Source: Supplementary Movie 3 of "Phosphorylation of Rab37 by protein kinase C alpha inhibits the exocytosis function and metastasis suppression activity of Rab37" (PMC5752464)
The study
The authors work with human lung cancer cells and ask whether the kinase PKCα affects the small GTPase Rab37, a regulator of vesicle transport, and the handling of its secreted cargo TIMP1.

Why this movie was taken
It is one of a set of three comparing Rab37-expressing cells as control, with added PKCα, or with PKCα knocked down; this one is taken to be the knockdown. PC-14 cells stably expressing FLAG-tagged wild-type Rab37 (not fluorescent) also carry GFP-TIMP1 (green) and siRNA against PKCα. Imaging is by TIRF, which shows fluorescence close to the plasma membrane. The authors followed horizontal and vertical movements of GFP-TIMP1 vesicles. Single panel; the printed clock runs from 00:00.003 to 02:58.003 (read as min:s, about 3 min). Scale bar 20 µm.

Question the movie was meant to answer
How do GFP-TIMP1 vesicles near the plasma membrane behave over time in these cells, and how much do they move?

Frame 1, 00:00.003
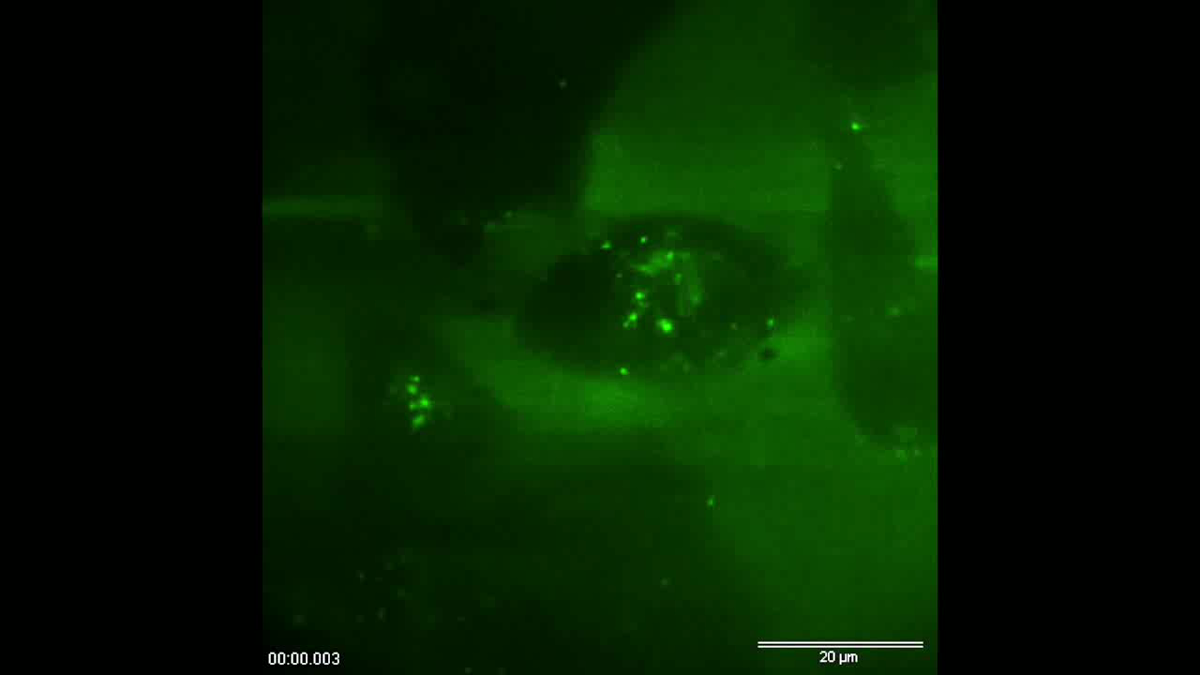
These PC-14 lung cancer cells run a secretory pathway. TIMP1, an inhibitor of matrix metalloproteinases, is made in the ER, passes through the Golgi, and leaves in vesicles that must reach, dock at and fuse with the plasma membrane. Rab37, when GTP-bound, recruits effectors for that last leg. Here it is overexpressed but invisible, so only its cargo, GFP-TIMP1, reports on it. With PKCα presumably knocked down, the experiment asks whether the kinase alters this traffic: sideways travel shows as displacement, while approach to or retreat from the membrane shows as brightening or dimming in the evanescent field.

At the start, the central cell, about 35 µm long, holds most of its bright cargo in one inner zone, where discrete vesicles surround a fainter, ribbon-like patch. That patch is probably Golgi or clustered carriers, and its visibility suggests that the illumination reaches somewhat beyond the membrane. Only a few vesicles sit near the cell margin. A neighbouring cell probably owns the separate tight cluster of puncta. The cell body is darker than its surroundings, so the diffuse signal probably comes from neighbouring cells or background, and cannot be read as secreted TIMP1. One frame cannot distinguish docked from moving vesicles.

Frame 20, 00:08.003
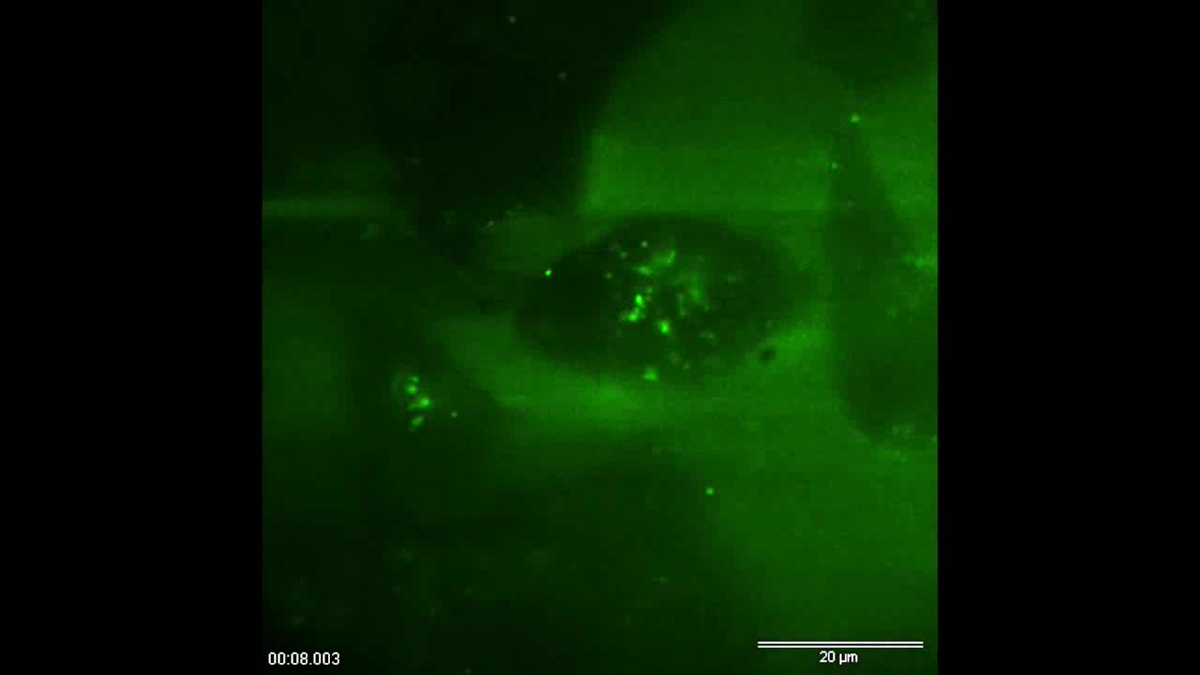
The central cell's TIMP1 carriers behave as two pools. The inner vesicles and ribbon-like patch largely hold their place over 8 s, with neighbours only jostling, as expected if they are tethered, crowded or part of the Golgi. Carriers near the margin turn over within seconds. One spot, probably the same vesicle throughout, moves outward along the upper edge to the narrow end of the cell: it is faint at 2 and 4 s, covers about 2 µm by 6 s, then nearly stops and shines. About 1 µm/s suits motor-driven transport on microtubules, and the halt with brightening suggests capture close to the membrane, possibly docking.

The vesicle at the lower margin is gone by 2 s, one at the blunt end has faded by then, and another appears near the lower margin by 8 s. A bright upper-margin vesicle is lost between 2 and 4 s. The whole field dims then too, probably because the display is scaled to the brightest vesicle, but this vesicle also loses most of its contrast against its surroundings, so it really left. No spreading cloud of released TIMP1 is visible, so fusion, retreat from the membrane and sideways travel all remain possible. Cargo therefore still moves under the presumed knockdown, but whether less than in controls is unknown.

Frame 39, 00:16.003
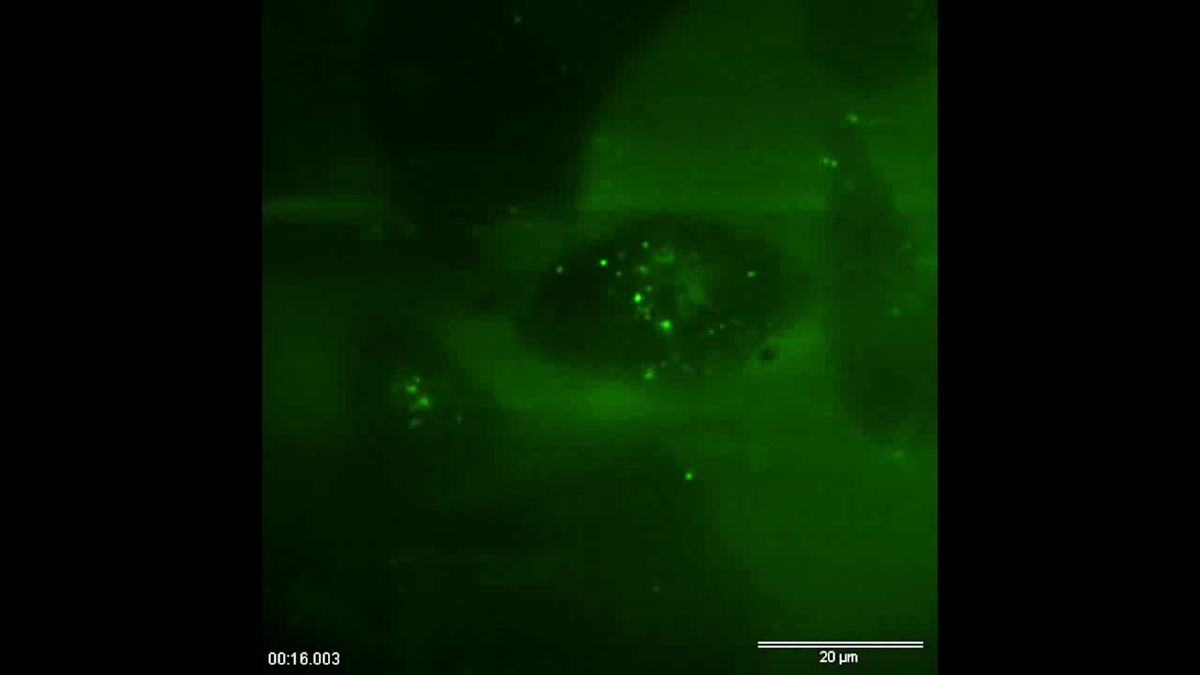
The central cell keeps exchanging TIMP1 carriers between the cytoplasm and the zone just above its plasma membrane. The vesicle that had halted at the narrow end is gone by 10 s with no visible cloud of released cargo, so my earlier suggestion of docking weakens: the stop lasted only seconds, and retreat or fusion remain possible. By 16 s one spot lies about 1.5 µm from its old place, and a brighter one, there since 14 s, sits about 7 µm farther in; neither can be matched to it.

Toward the opposite end, a faint carrier brightens by 10 s, is lost from view at 14 s, and a spot is bright again at 16 s. The successive positions advance about 2 µm toward the blunt end, so one carrier is probably creeping at about 0.3 µm/s while it bobs in depth, though replacement is not excluded. A vesicle outside this cell travels about 3 µm in one direction over 8 s, at a fairly even 0.3–0.6 µm/s; that is slower than the earlier run but looks like continuous transport.

The inner pool also remodels: one of its brightest carriers breaks up or fades between 12 and 14 s, although the surrounding signal recovers.

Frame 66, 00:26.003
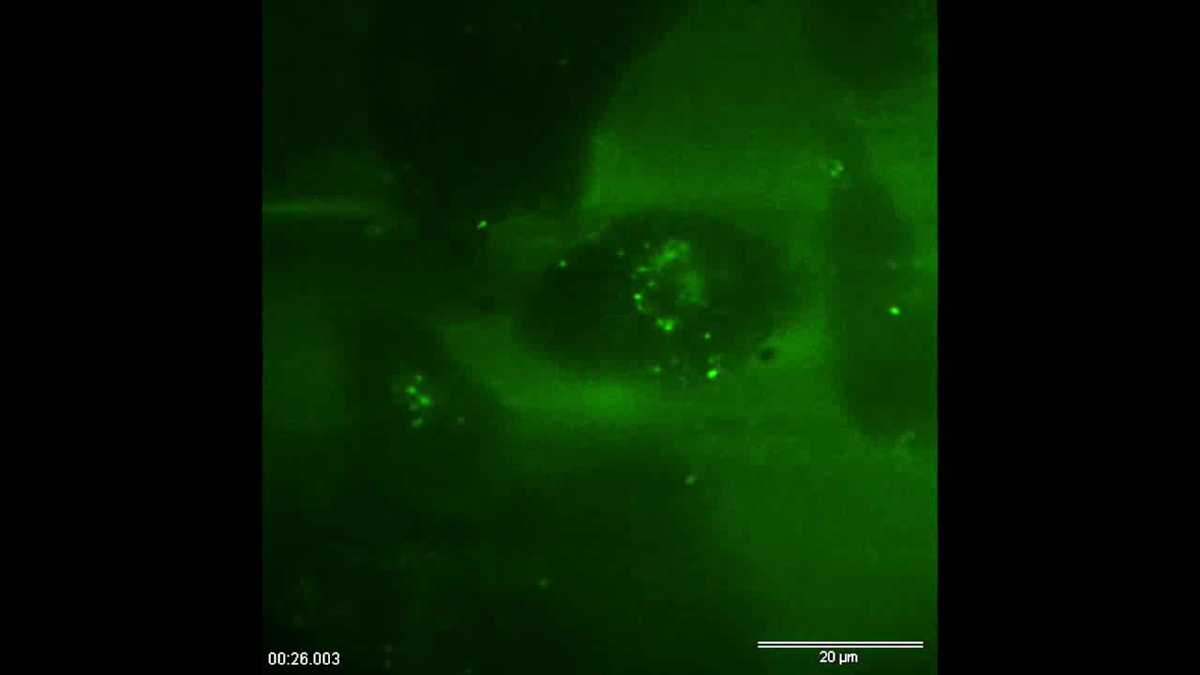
The central cell shifts its near-membrane TIMP1 toward the lower margin, while carriers elsewhere come and go. Two bright vesicles, one near the narrow end and one toward the opposite end, disappear between 16 and 18 s with no visible cloud of released cargo, so fusion, retreat and fast sideways travel all remain possible. A third, at the narrow-end margin, instead brightens by 18 s and stays within about 1 µm through 26 s, as a tethered carrier would. From 18 to 24 s several faint carriers gather and rearrange along the lower margin, and by 26 s one is much brighter although the field has dimmed. It may have approached the membrane, or several carriers may have clustered; the 2 s sampling cannot tell.

In the cell alongside, a faint carrier brightens from 22 s and stays bright at 26 s with almost no sideways shift. This is the clearest case so far of probable vertical approach followed by a brief hold. At that cell's tip, two carriers become a tight group of three or four, so cargo is collecting there too.

The inner ribbon stays in place, but its upper arc strengthens while one of the brightest vesicles beside it dims, consistent with cargo redistribution or a change in depth.

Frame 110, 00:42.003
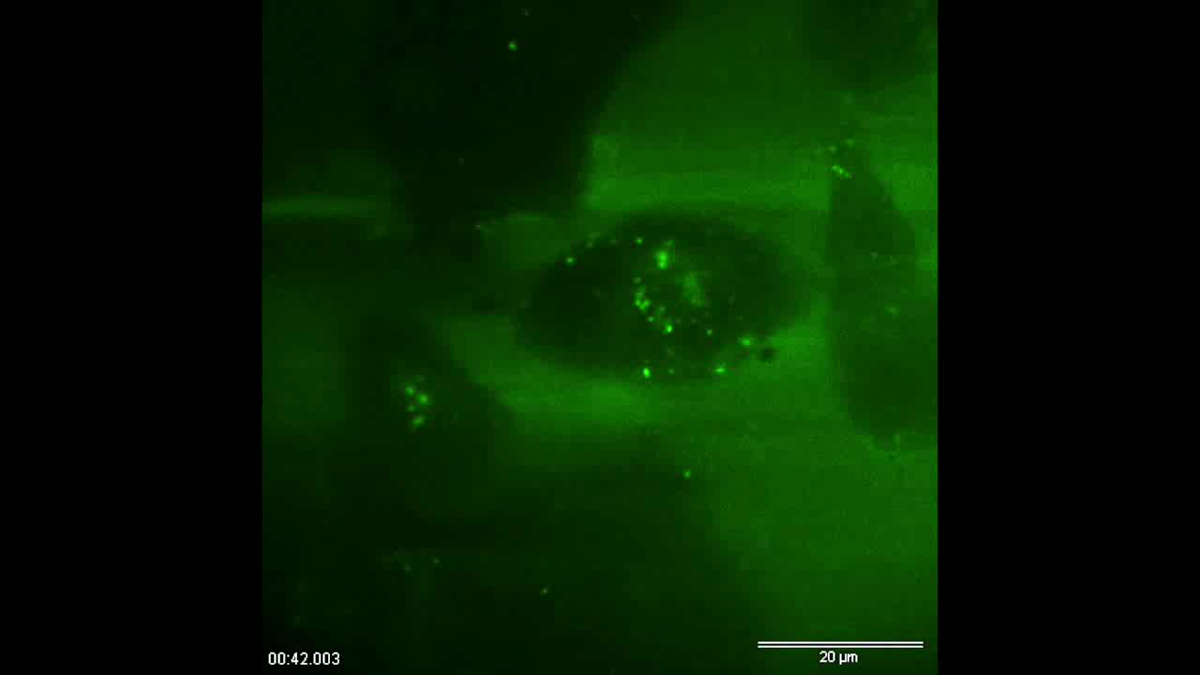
The central cell now keeps part of its TIMP1 cargo at the periphery instead of only passing it through. The lower-margin vesicle that brightened at 26 s dims by 28 s, yet a spot stays within about 1 µm of it through 42 s. It is probably the same carrier, tethered or caught in the cortical actin. About 8 µm along the same margin, faint carriers give way to a second bright spot by 34–36 s, which also stays. The carrier at the narrow-end margin persists as well, with about 1 µm of drift, and spots line the upper margin by 42 s. Delivery to the edge therefore continues, but prolonged residence does not prove docking.

Within the inner pool, the upper arc forms a bright bar by 30 s, then shrinks by 34 s to a compact spot, while the central patch persists. Cargo may be condensing into carriers or leaving, though a depth change would look similar.

In the cell alongside, the carrier held since about 22 s dims step by step from 30 to 36 s, although the field is not darker, but a faint spot stays at exactly its place through 42 s. A gradual fade without loss of position fits partial retreat of a still-tethered carrier better than fusion.

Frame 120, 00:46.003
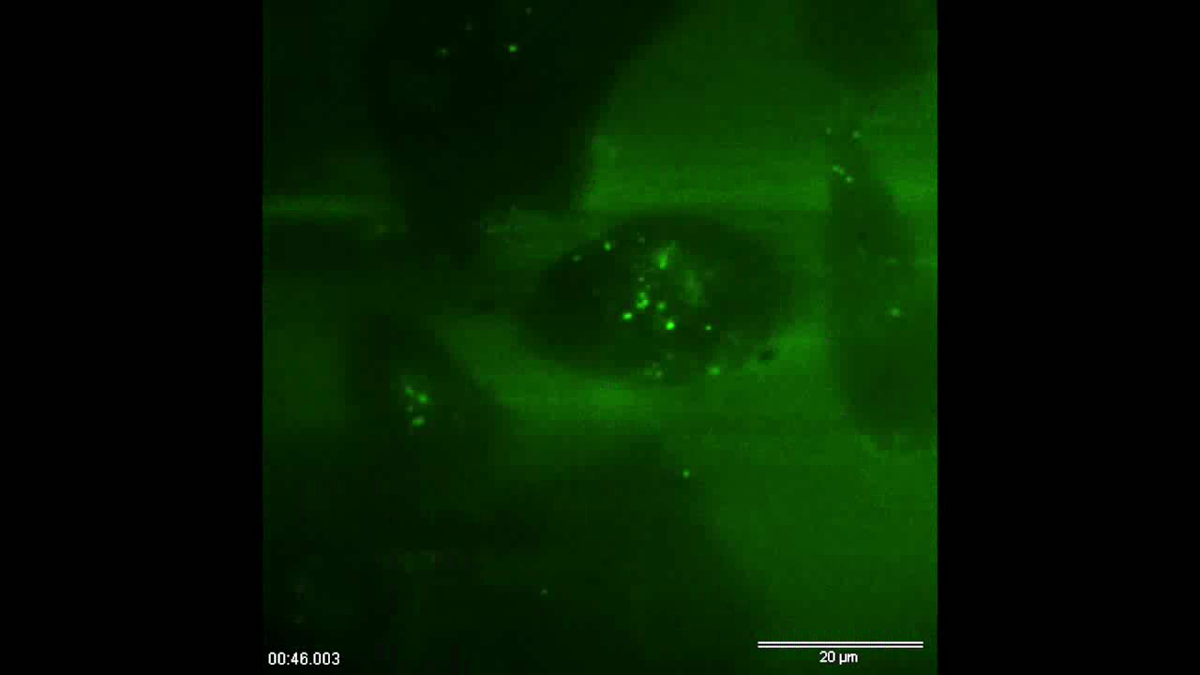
The central cell gives up part of the TIMP1 cargo it had been holding at its lower margin, so that residence was temporary. One peripheral vesicle, nearest the blunt end and bright only at 42 s, is lost by 44 s even though the whole field has brightened, so general dimming cannot explain it. A long-held bright vesicle has lost about half its contrast by 44 s, and only a few faint spots remain there at 46 s. It may have retreated, fused, or been a cluster that separated; no spreading cloud of released TIMP1 is visible. Its remaining bright neighbour stays but dims and shifts by less than 1 µm, as expected of a loosely tethered carrier.

Along the upper margin, the long-held narrow-end spot fades between 44 and 46 s while another brightens about 4 µm away. The first is still faintly in place at 46 s and the second was already faint at 44 s, so these are two carriers moving vertically, not one making a run.

Within the inner pool, a bright vesicle now stands about 2 µm outside the main cluster, possibly a departing carrier, though it could have risen from below. The ribbon and one nearby vesicle stay in place, so mobile and anchored cargo coexist.

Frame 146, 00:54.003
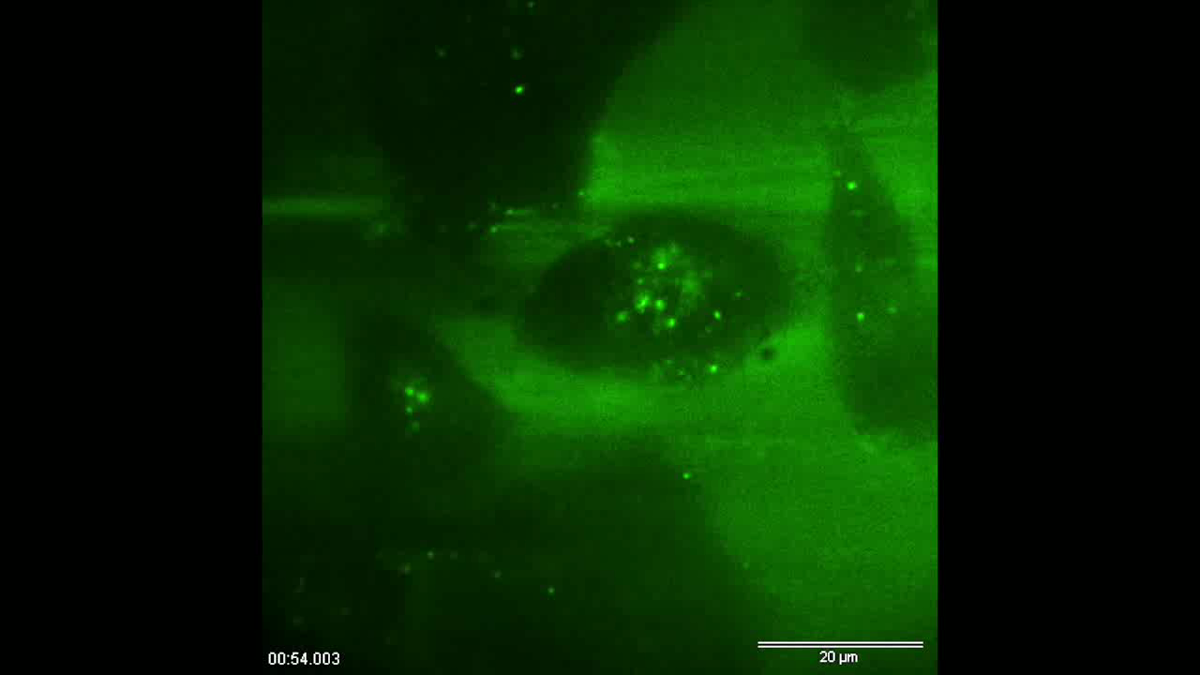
The central cell again brings TIMP1 carriers briefly to its membrane without keeping most of them there. At the lower margin a bright vesicle appears at 52 s and is lost by 54 s, although the field stays bright, while its long-held neighbour remains in place. No spreading cloud of cargo is visible, so a short visit or unresolved fusion both fit. The carrier seen just outside the inner cluster fades by 48 s, and a spot is back within about 1 µm of its place by 54 s, more likely a return than a replacement. This weakens the idea of steady departure.

Neighbouring cells do the same. In the upper cell, a carrier is faint at 52 s and bright in place at 54 s, about 4–5 µm from an older, dimming one, suggesting vertical approach. In the cell alongside, the row of three vesicles near its tip becomes one bright and one faint spot, probably by clustering or loss, and another carrier lower down, absent at 50 s, is bright by 54 s.

The whole field brightens from 50 s, so the many faint new puncta cannot be counted as extra delivery.

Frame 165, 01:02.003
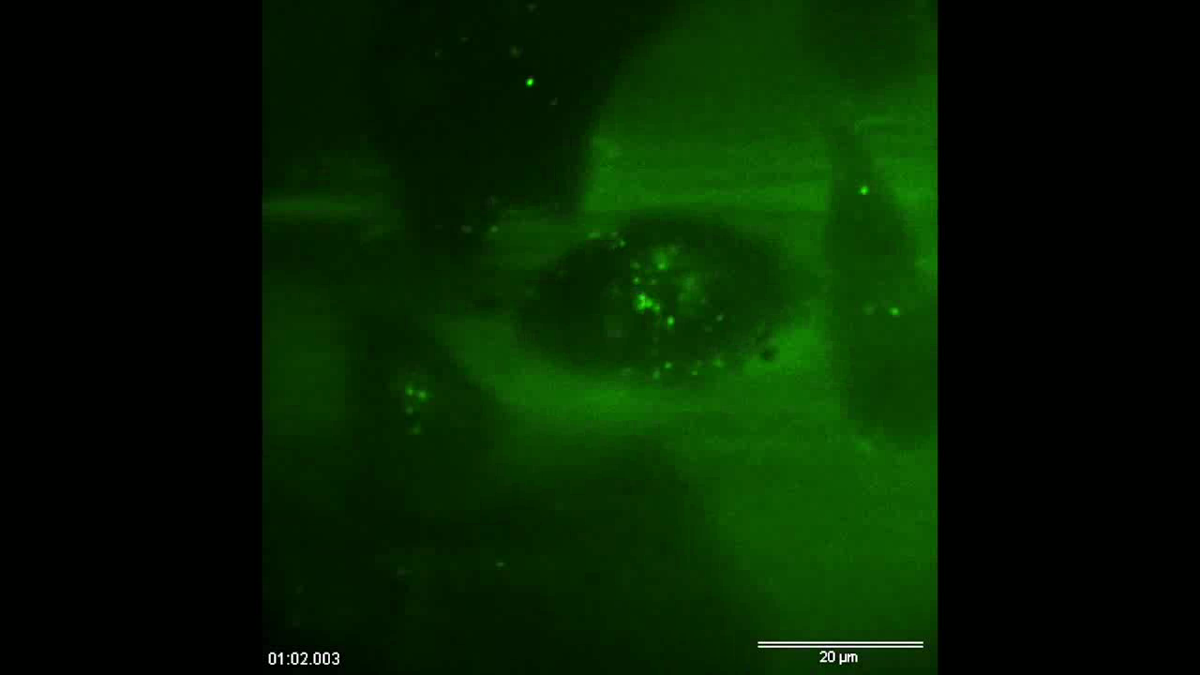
Neighbouring cells carry TIMP1 vesicles slowly along the membrane, while the central cell mainly regroups and exchanges its own. The bright carrier in the upper cell advances about 1.6 µm, mostly before 60 s, and another in the cell alongside creeps about 1.5 µm. Roughly 0.2 µm/s with sustained brightness suits tethered or intermittent transport, not the earlier 1 µm/s run. Lower in the cell alongside, one carrier dims between 58 and 60 s as its neighbour brightens by 62 s, suggesting independent vertical movements.

In the central cell, a vesicle on the blunt-end side of the inner cluster fades between 56 and 58 s while the field recovers, yet a weak spot keeps its place through 62 s, so it probably sank without leaving. Another, on the narrow-end side, is lost by 60 s. The broad faint patch left there is too blocky to read as spreading TIMP1, so retreat, a move out of view or unresolved fusion all fit. At the upper margin a vesicle is bright only at 58 s and nearly gone by 62 s, another brief visit. Two inner vesicles draw into a compact cluster, and spots reappear along the lower margin.

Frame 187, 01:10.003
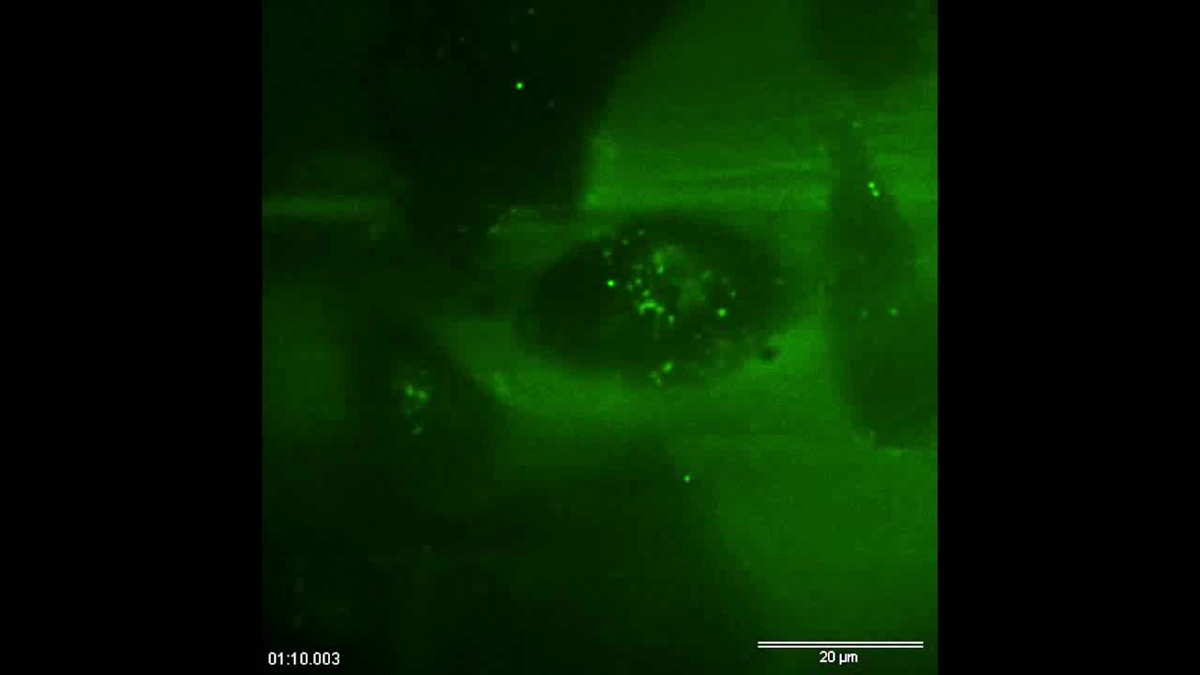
The cells keep lifting TIMP1 carriers to the membrane, and once there these mostly hold position. In the central cell, a vesicle becomes bright by 68 s about 3 µm from the inner cluster, toward the narrow end, although the field has dimmed, and stays in place at 70 s. The blunt-end vesicle that had dimmed regains brightness in the same place by 64–70 s. Below this cell, the vesicle that had travelled and then stopped early in the movie is out of view at 62 s and back within about 0.5 µm at 64 s. Return of a tethered carrier fits both.

The upper cell's creeping carrier shows both motions: it turns back about 1.4 µm, ending within 1 µm of where it stood at 54 s, and dims at 66–68 s while recovering by 70 s, so it probably sank and returned. In the cell alongside, one spot elongates by 68 s and resolves into two about 1 µm apart, either a splitting carrier or two vesicles separating.

The central cell's inner cluster loosens into an arc, so its compaction was transient. Along the lower margin, carriers toward the blunt end are lost by 66 s while two neighbours persist.

